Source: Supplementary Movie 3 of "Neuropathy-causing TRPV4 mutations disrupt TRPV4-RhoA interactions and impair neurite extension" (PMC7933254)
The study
The authors examine how TRPV4, a calcium-permeable cation channel of the cell surface, and RhoA, a small GTPase that regulates the actin cytoskeleton, relate to each other, and compare normal TRPV4 with disease-causing mutants.

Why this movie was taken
To record RhoA activity and calcium together in the same living cells. The cells are a HEK293-derived line (T-Rex-TRPV4) induced with tetracycline to express TRPV4 with the neuropathy mutation R269C, and transfected with the RhoA2G FRET biosensor. They were kept in a TRPV4 blocker (HC067), which was removed for the experiment; the TRPV4 agonist GSK101 (100 nM) was given at time 0. Left: normalized FRET (NFRET, FRET signal divided by donor intensity) in false colour; higher NFRET means more active RhoA. No colour key is shown; warm colours are presumably higher. Middle: biosensor distribution (mVenus, grey). Right: calcium dye Cal590 (red, brighter with more calcium). Confocal, one image every 10 s for 15 min; printed clock is min:s. No scale bar in the frames.

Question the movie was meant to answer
After agonist is given, do the calcium signal and RhoA biosensor signal change, and if so when and where in the cells?

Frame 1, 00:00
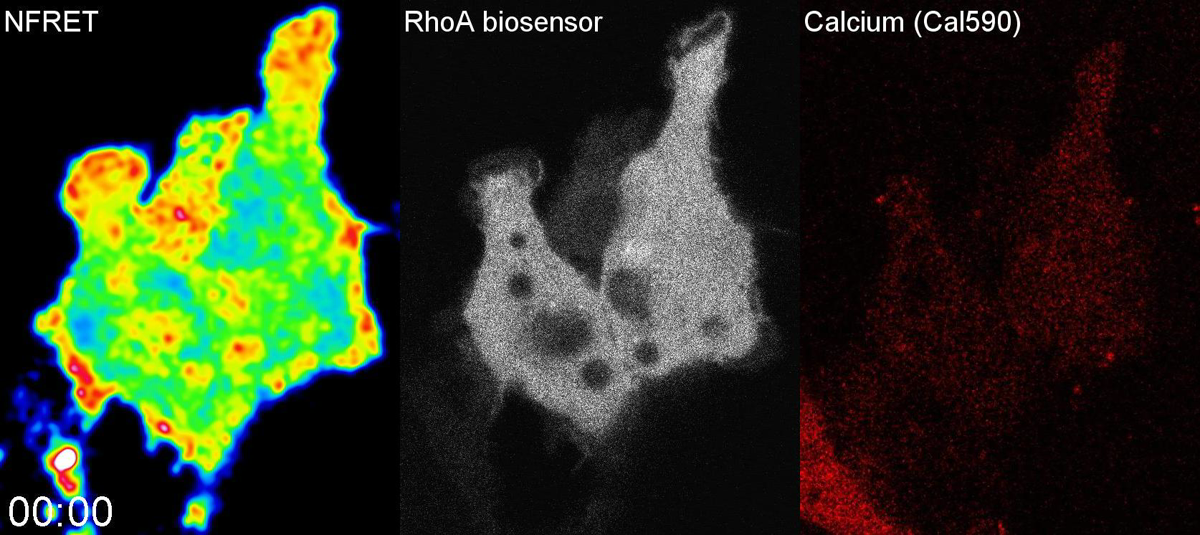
These HEK293-derived cells carry TRPV4-R269C, a neuropathy mutant altered in the channel's cytosolic ankyrin-repeat domain. Open TRPV4 lets calcium flow down its steep gradient into the cytosol. RhoA cycles between inactive GDP-bound and active GTP-bound forms; when active, it drives actin assembly through formins and myosin contraction through ROCK. RhoA2G reports that balance, because its RhoA folds onto a linked binding domain when loaded with GTP, raising FRET. The experiment asks whether opening the mutant channel with GSK101 changes RhoA activity, and whether calcium changes with it.

At agonist addition the cells look close to rest. Cal590 is faint in the two adjoining, strongly biosensor-expressing cells, so no large calcium rise is yet visible, although blocker washout could already allow some leak. A neighbour at the field's edge is much brighter, from either higher calcium or more dye. The cells are spread, with tapering extensions, and the sensor fills their cytoplasm but is weaker in rounded regions, probably nuclei and vacuoles. NFRET is intermediate across the cell bodies and higher in extensions and patches of the margin, suggesting more active RhoA where actin remodels, though ratios from thin edges and the dim third cell are less reliable.

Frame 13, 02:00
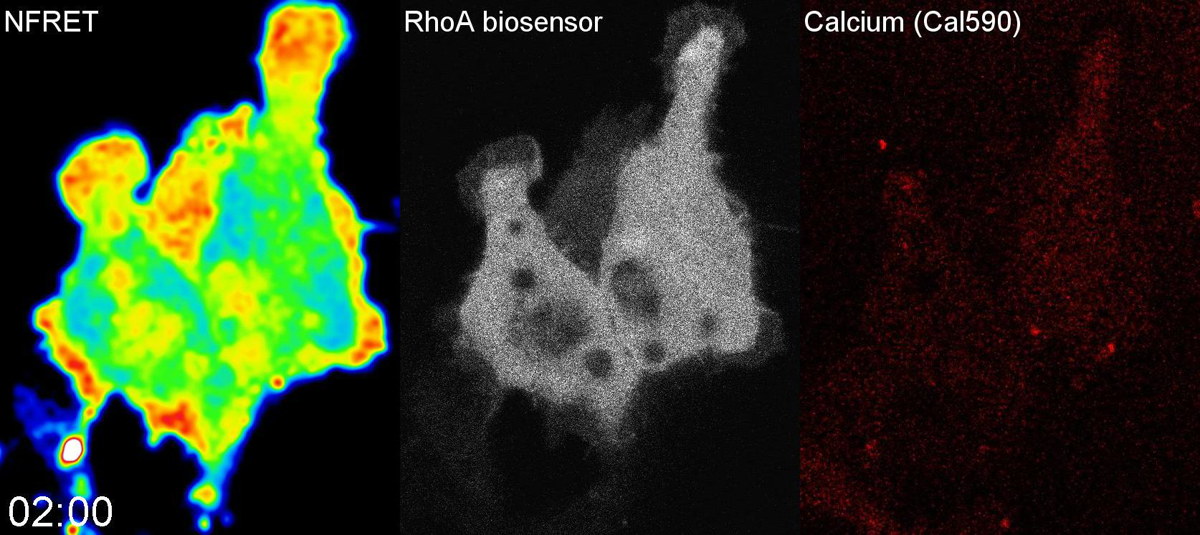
The cells extend thin, sheet-like protrusions after agonist addition, before any visible calcium rise. Both extension tips gain wider fringes of weakly biosensor-filled cytoplasm, mostly after the first minute, and the lower margins and side corners widen too. These look like lamellipodia, which in other cells are pushed out by Rac- and Arp2/3-driven branched actin. Their trigger could be early channel opening below the dye's detection, blocker washout or ordinary spreading.

Cal590 stays faint in the two main cells, so there is no sign of a large, sustained influx. The bright neighbour instead dims steadily; calcium clearance, bleaching or dye loss, or a focus shift could explain this.

RhoA activity shows no cell-wide increase. NFRET remains intermediate in the cell bodies and higher in the extensions, with a new high patch along the lower margin where the edge is spreading. That may be local RhoA activation in the protrusion, but the sensor signal there is weak. The cells are not contracting.

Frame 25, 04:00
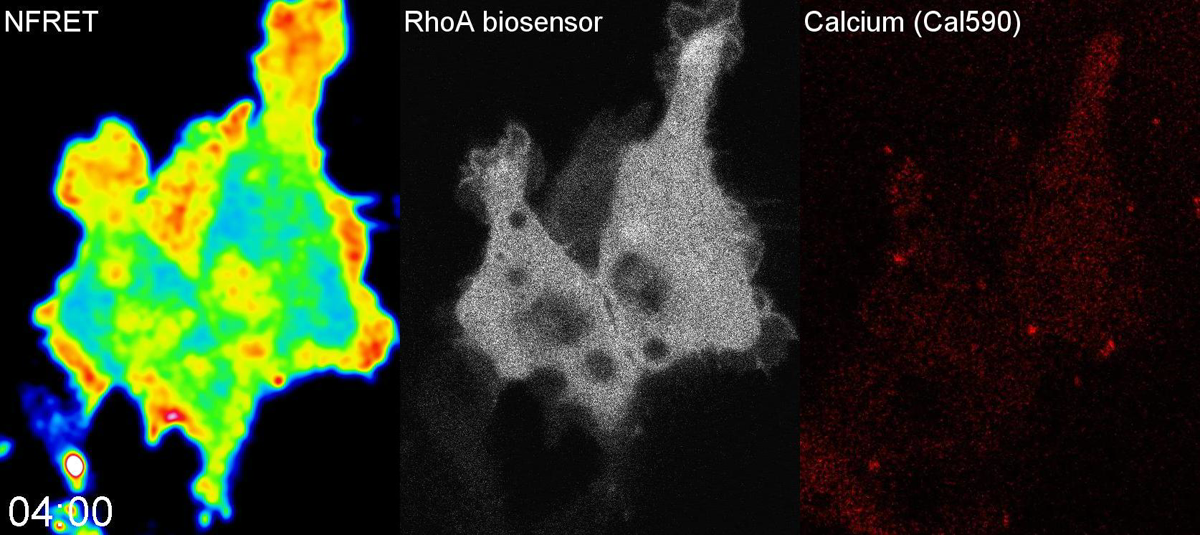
The cells' lamellipodia turn from smooth sheets into ruffles. From about 02:40, the fringe on the left-hand cell's extension breaks into curled folds with bright rims, and by 04:00 it is ragged and partly drawn back toward the shaft. The other extension's tip becomes scalloped in the same way, while that cell's free flank and lower corner push out small rounded lobes. In other cells, ruffles form when actin-driven sheets adhere poorly and fold back, so membrane dynamics here seem to be outpacing stable attachment. The lobes could instead be small blebs.

RhoA activity appears to become more peripheral: NFRET rises along the flank and in the lower-margin patch, which peaks from about 03:20, but drifts slightly lower in the cell bodies. Folding thin edges could distort this ratio.

Cal590 remains within its noise in the two main cells, so their ruffling has no detectable calcium rise beside it. The neighbour at the field's edge dims until about 03:20 and then begins to brighten again by 04:00, possibly the start of a calcium rise. The main cell bodies hold their spread outline, arguing against global RhoA-driven contraction so far.

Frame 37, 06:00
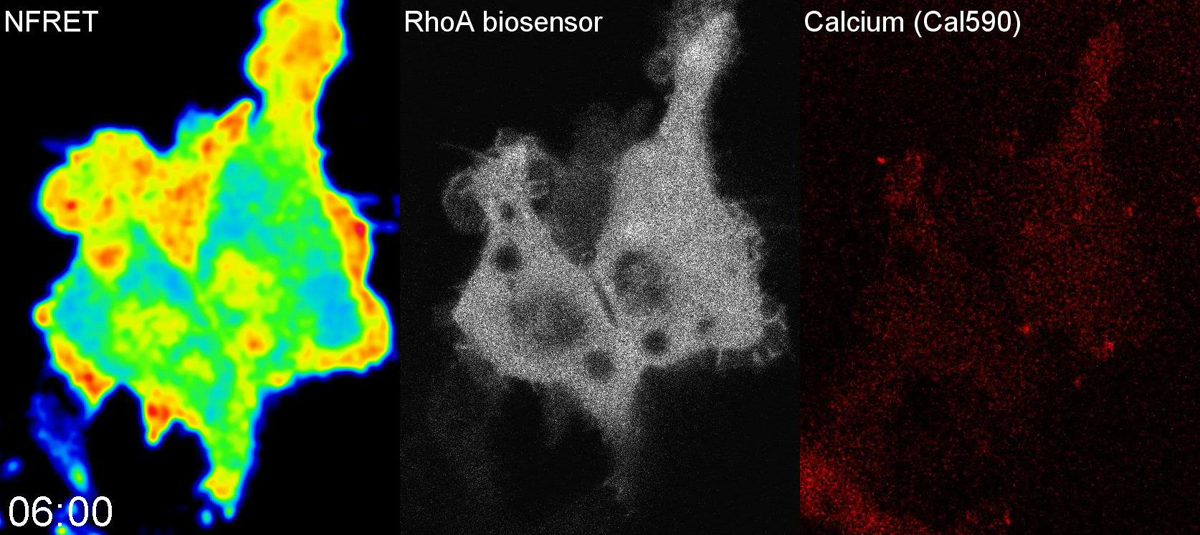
The first clear calcium rise appears in the neighbour at the field's edge, while the two main cells keep ruffling without one. That neighbour's Cal590, nearly lost at 03:20, climbs about fivefold by 05:00 and holds there, at roughly half its starting brightness. Delayed influx through TRPV4-R269C is a likely cause, though its earlier dimming means that movement or a focus shift could contribute. The area just below the left-hand cell also brightens weakly around 05:20–05:50, then fades.

The left-hand cell's extension, ragged at 04:00, spreads again into rounded lobes on both sides, while the lobe at its neighbour's lower corner collapses into small curls. The dim third cell also pushes out lobes late in the interval. This repeated extension and folding suggests ongoing actin turnover with weak attachment, though some lobes could be blebs. One vacuole in the left-hand cell enlarges and another appears near the neighbour's lower edge; macropinocytosis from ruffles is a possible source, but swelling or focus could also explain them.

NFRET stays high at the margins, while the lower-margin patch subsides. The enlarging vacuole also reads high, as do the nuclei and the dim cell. High ratios thus track sparse sensor, so my earlier reading of increasingly peripheral RhoA activity is less secure.

The main cells' Cal590 remains near noise and their bodies do not contract. The slit between them becomes clearer, perhaps from slight loosening of their contact.

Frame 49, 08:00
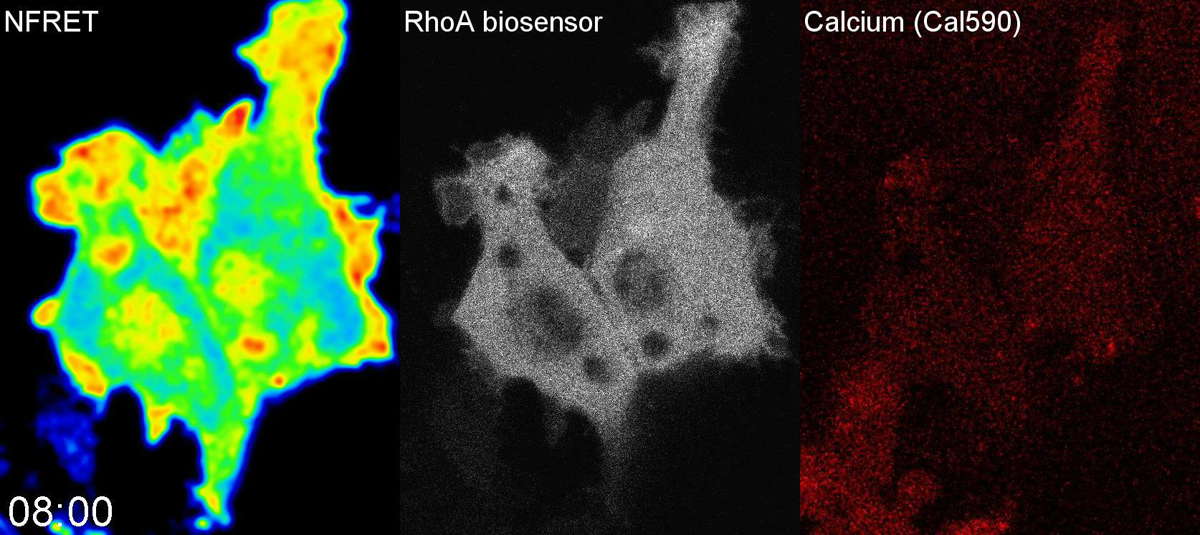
More neighbours now raise their calcium, but still not the two strong biosensor expressers. From about 07:00, Cal590 jumps within half a minute in a cell at the field's lower edge, then partly fades by 08:00, whereas the already bright neighbour beside it stays up. By 07:40 Cal590 also fills a formerly dim area just below the left-hand cell and stays up. A rounded bulge there at 08:00 could be a bleb. Delayed influx through opened TRPV4-R269C is the likely cause, with the different lags perhaps reflecting slow blocker loss or uneven channel expression; a focus shift could contribute.

The two main cells show at most a slight brightening, barely above noise. Their ruffles continue to fold and become spikier, the slit between them narrows again, and neither cell contracts. The loosening I suggested earlier therefore did not persist.

RhoA activity does not rise with the neighbours' calcium: NFRET falls a little in the left-hand cell's lower body and beside the cell contact. The calcium-responding area carries too little sensor to judge.

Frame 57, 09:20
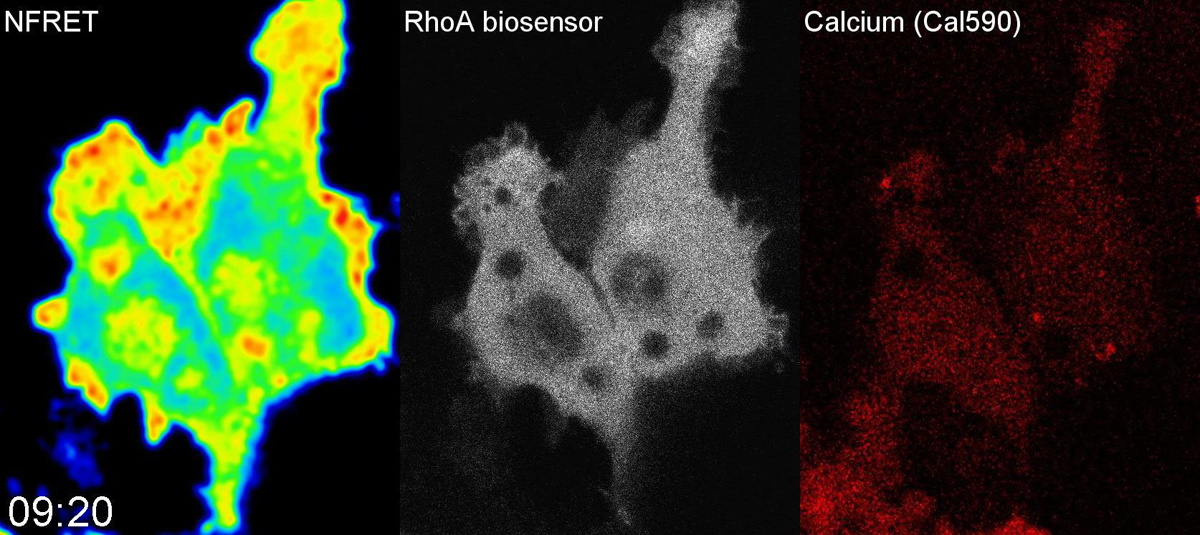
Calcium now begins to rise in the left-hand biosensor-expressing cell, the first cell here in which calcium and RhoA can be compared. From about 08:30 Cal590 brightens gradually through its body, and by 09:20 it stands clear of the background; its neighbour brightens less. A slow climb without spikes fits sustained influx through TRPV4-R269C better than pulsed store release, though store release could contribute.

RhoA activity does not rise alongside it. NFRET drifts slightly lower in both cell bodies and stays high at thin margins. If RhoA responds to calcium, the response is delayed or needs a larger rise.

The left-hand cell's extension pulls in its outer lobes, which curl into a tight ragged fringe, but its body barely narrows, so this looks like local ruffle withdrawal rather than whole-cell contraction. The vacuole near the neighbour's lower corner enlarges. The larger vacuoles exclude Cal590 as well as sensor, supporting fluid-filled compartments and making their high NFRET unreliable as a sign of RhoA activity.

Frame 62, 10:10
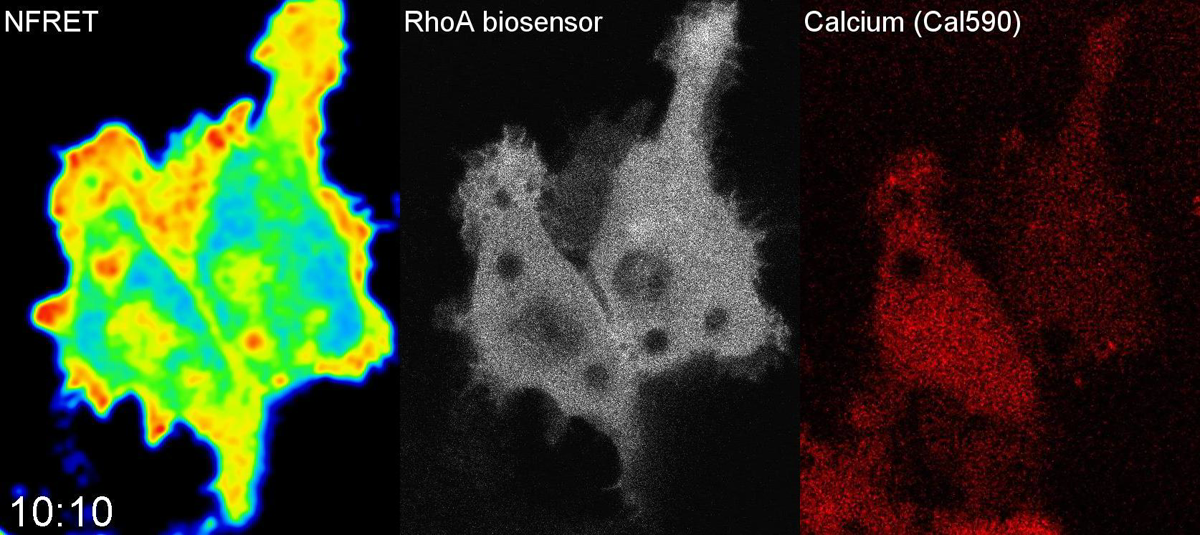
The left-hand cell's calcium rise becomes large. Cal590 climbs in every successive frame through 10:10, filling the body, the nuclear region and the extension while leaving the vacuole dark. This steady ramp suggests that influx, probably through TRPV4-R269C, now outpaces extrusion and store uptake. The signal stops sharply at the contact and the neighbour stays faint, so calcium is not visibly spreading between these cells, and each probably responds on its own schedule. The cell at the field's lower edge brightens again, beyond its first response, and the dark area under the left-hand cell starts to brighten from about 10:00.

RhoA activity begins to follow. In the left-hand cell NFRET is lowest at about 09:30–09:40 and then rises, first and most in the outer corner, the lower body and the tail below the contact; the remaining low areas shrink only slightly. The onset trails the steep calcium climb by roughly half a minute, but NFRET appears smoothed over neighbouring time points, so that delay is approximate. The shift is still modest, and the neighbour's low areas change in places too, so I treat it as provisional.

The corner gains a small, faint rounded lobe, possibly a bleb, and the extension's fringe pulls in further. The body narrows only slightly, so strong contraction has not begun.

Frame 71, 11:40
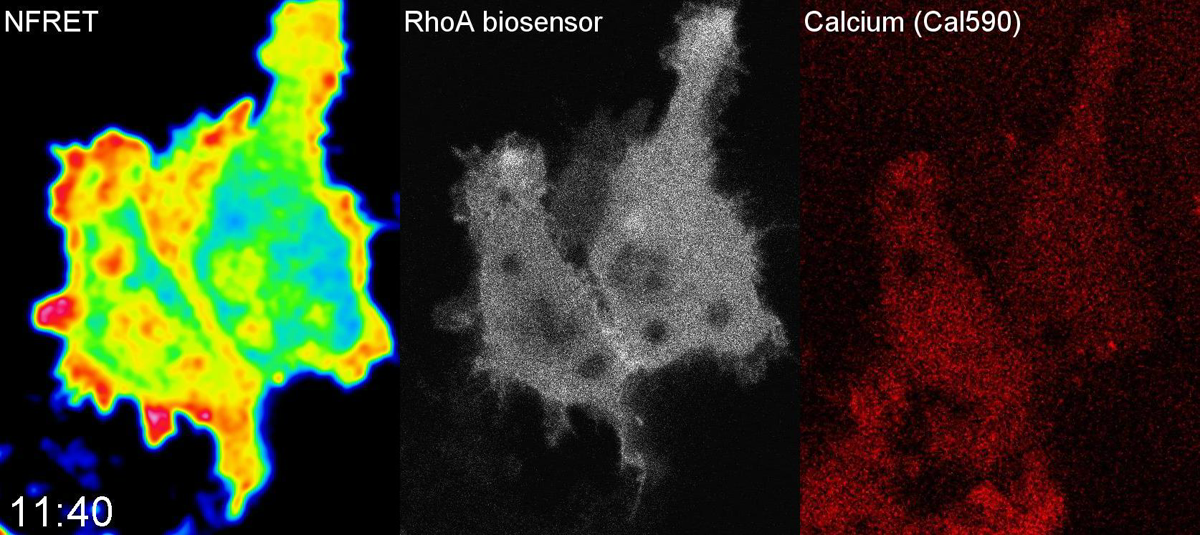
RhoA activity now rises across the left-hand cell, following its calcium increase by about a minute. Low-NFRET areas in the body give way to intermediate and high ratios, and the corner lobe, lower-margin points and extension edge become the highest. The neighbour, whose Cal590 brightens only modestly, keeps broad low-NFRET areas. Sensor dims by only a few percent, and alike in both cells, so dimming does not explain this contrast, although ratios from sparse margins remain uncertain. A calcium-responsive GEF is a plausible link: in fibroblasts TRPV4 calcium reaches RhoA through CaMKII and the GEF TEM4 (PMC11974816). Release of RhoA from the channel is less likely here, because R269C disrupts that binding (PMC10290081).

Calcium peaks near 10:20 and declines by 11:40, while NFRET keeps rising. Channel desensitization and calcium extrusion could lower it, as could dye loss or focus. The area just below the cell brightens to a peak around 10:40, then slowly fades, probably another cell responding on its own schedule.

The left-hand cell's lower margin draws up slightly, and its lower points and the tail below the contact thin into strands resembling retraction fibres. This fits local actomyosin-driven withdrawal, although the body still barely narrows. The upper vacuole shrinks, perhaps by losing fluid, while the neighbour's vacuoles do not.

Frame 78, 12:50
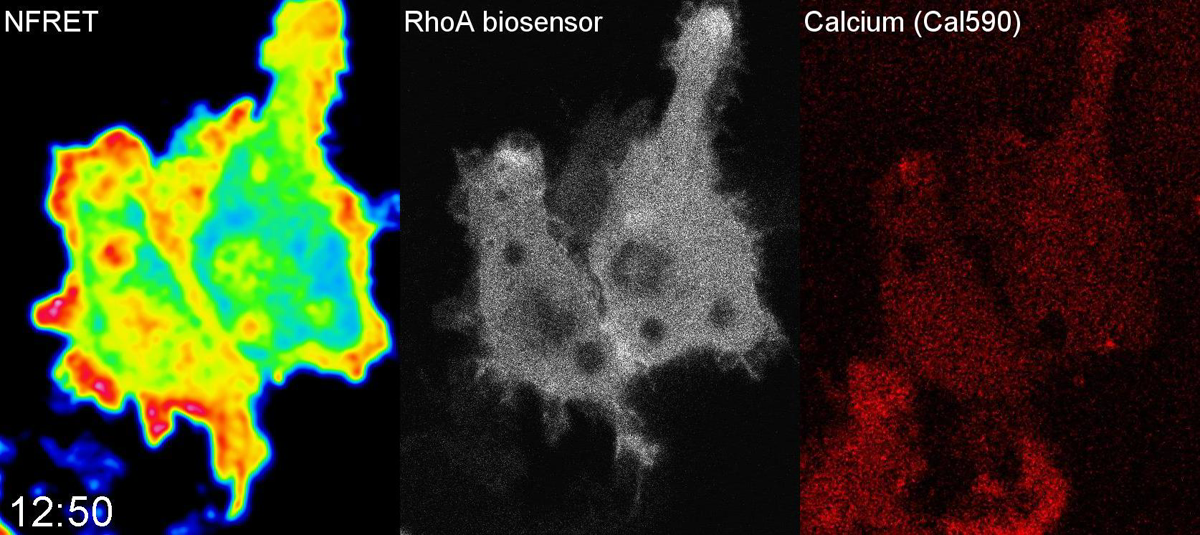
RhoA activity in the left-hand cell stays high while its calcium falls from the peak to a lower plateau. Cal590 declines smoothly to about the neighbour's level by 12:30–12:50, but remains well above where it stood before the response, with roughly a third of the rise left. NFRET stays raised, and the remaining low areas in the lower body fill in. RhoA therefore does not seem to need peak calcium, though the residual calcium could still help to sustain it. Slow GTP hydrolysis, persistent GEF activity or the sensor's own slow reversal could also hold it up, and sparse sensor may still exaggerate the margins.

The neighbour shows no comparable response. Its Cal590 holds at the modestly raised level it had reached by 11:40, and its lowest-NFRET areas shrink only slightly while much of the body remains low.

The tail below the contact gathers sensor-rich cytoplasm into a brighter knot above its thin strand, consistent with retraction. Both bodies otherwise keep their outlines, so raised RhoA activity has not yet produced visible whole-cell contraction. The cells below stay calcium-bright, and the one just under the left-hand cell's outer side brightens further.

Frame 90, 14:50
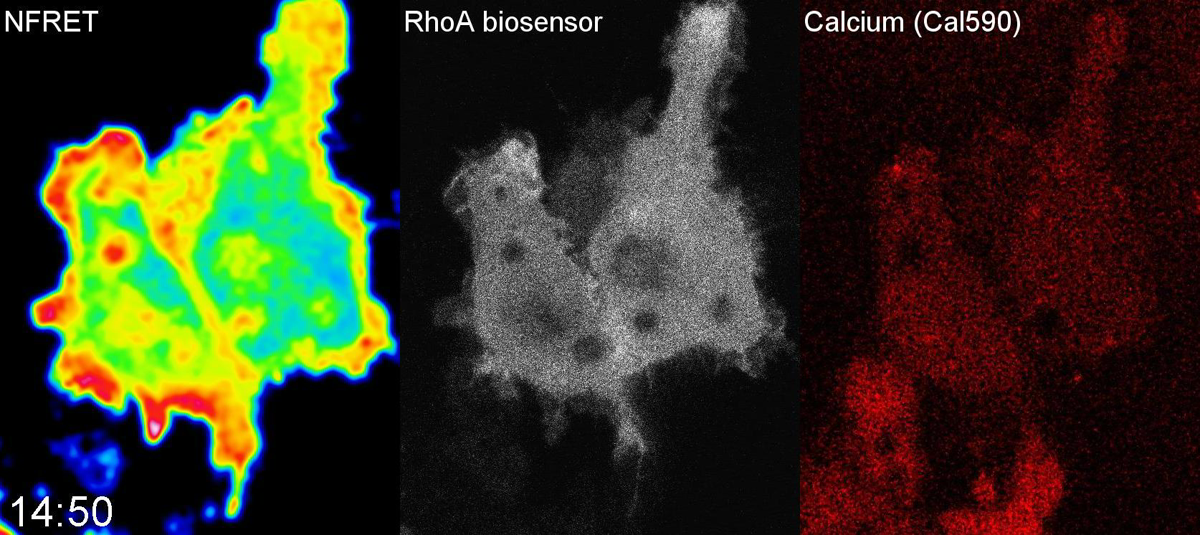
RhoA activity recedes partly in the left-hand cell's body and then levels off. Mean NFRET loses about a quarter of its displayed rise by about 14:00 and changes little afterward. Low-NFRET areas reopen beside the contact and in small patches of the lower body, probably as GAPs promote GTP hydrolysis and GEF drive fades. The margins stay high, with one lower point peaking near 14:10–14:30, though sparse sensor still complicates them.

The same cell's Cal590 holds its plateau until about 13:50, then drifts up slightly without a matching NFRET rise. This could be weak renewed influx or a small focus shift, perhaps too small or recent to re-engage RhoA. The persisting plateau of both signals means the response has not fully ended.

The neighbour's low-NFRET areas persist and broaden slightly, so it still shows no RhoA response like the left-hand cell's.

Ruffling resumes on the left-hand cell's extension, where a lobed fringe spreads and then curls, while both bodies largely keep their outlines. The calcium-bright cells below become more compact and smooth-edged with a dark gap between them, possibly by contraction or rounding, but their RhoA activity cannot be judged.

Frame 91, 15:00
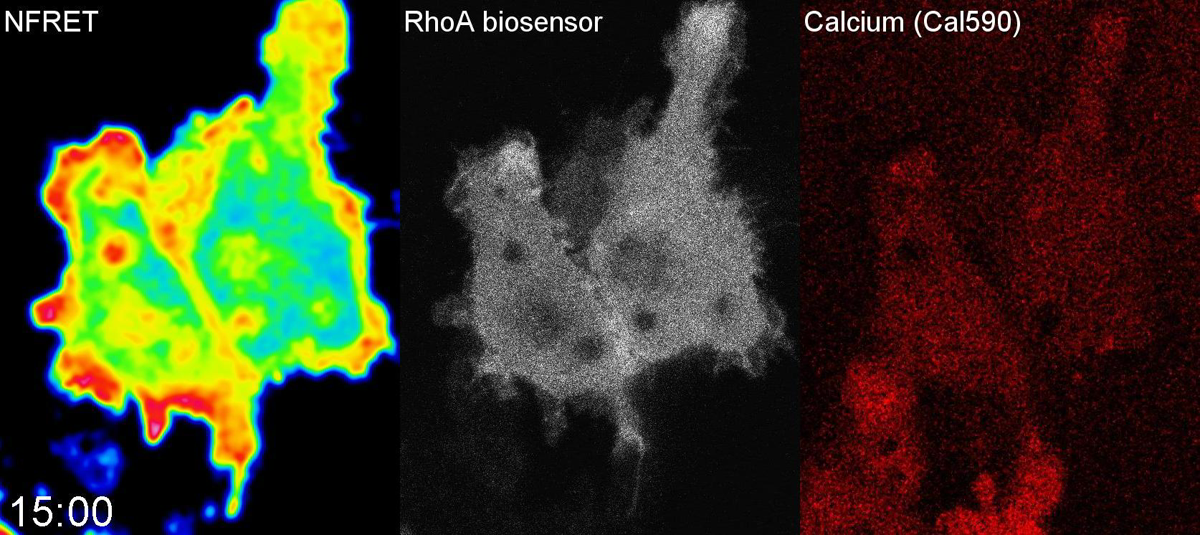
The cells do not visibly change state in these last 10 s. In the left-hand cell RhoA activity keeps its late pattern, with low-NFRET areas open beside the contact and margins still high, though the sharp point on its lower edge drops slightly from its peak. Its Cal590 stays modestly above the neighbour's, with the vacuole dark, but the difference from 14:50 is no larger than frame noise, so renewed influx remains unproven. The cells below stay calcium-bright, and neither main cell contracts.

Over the whole recording, the left-hand cell gives the clearest answer: calcium rises about 8.5 min after agonist, RhoA activity follows by roughly half a minute to a minute across the body and margins, and both fall back only partway by the end. Its weakly responding neighbour shows no comparable shift. That order fits calcium entry through TRPV4-R269C promoting RhoA activation, but one cell, without a calcium-free or blocker control here, cannot establish cause.

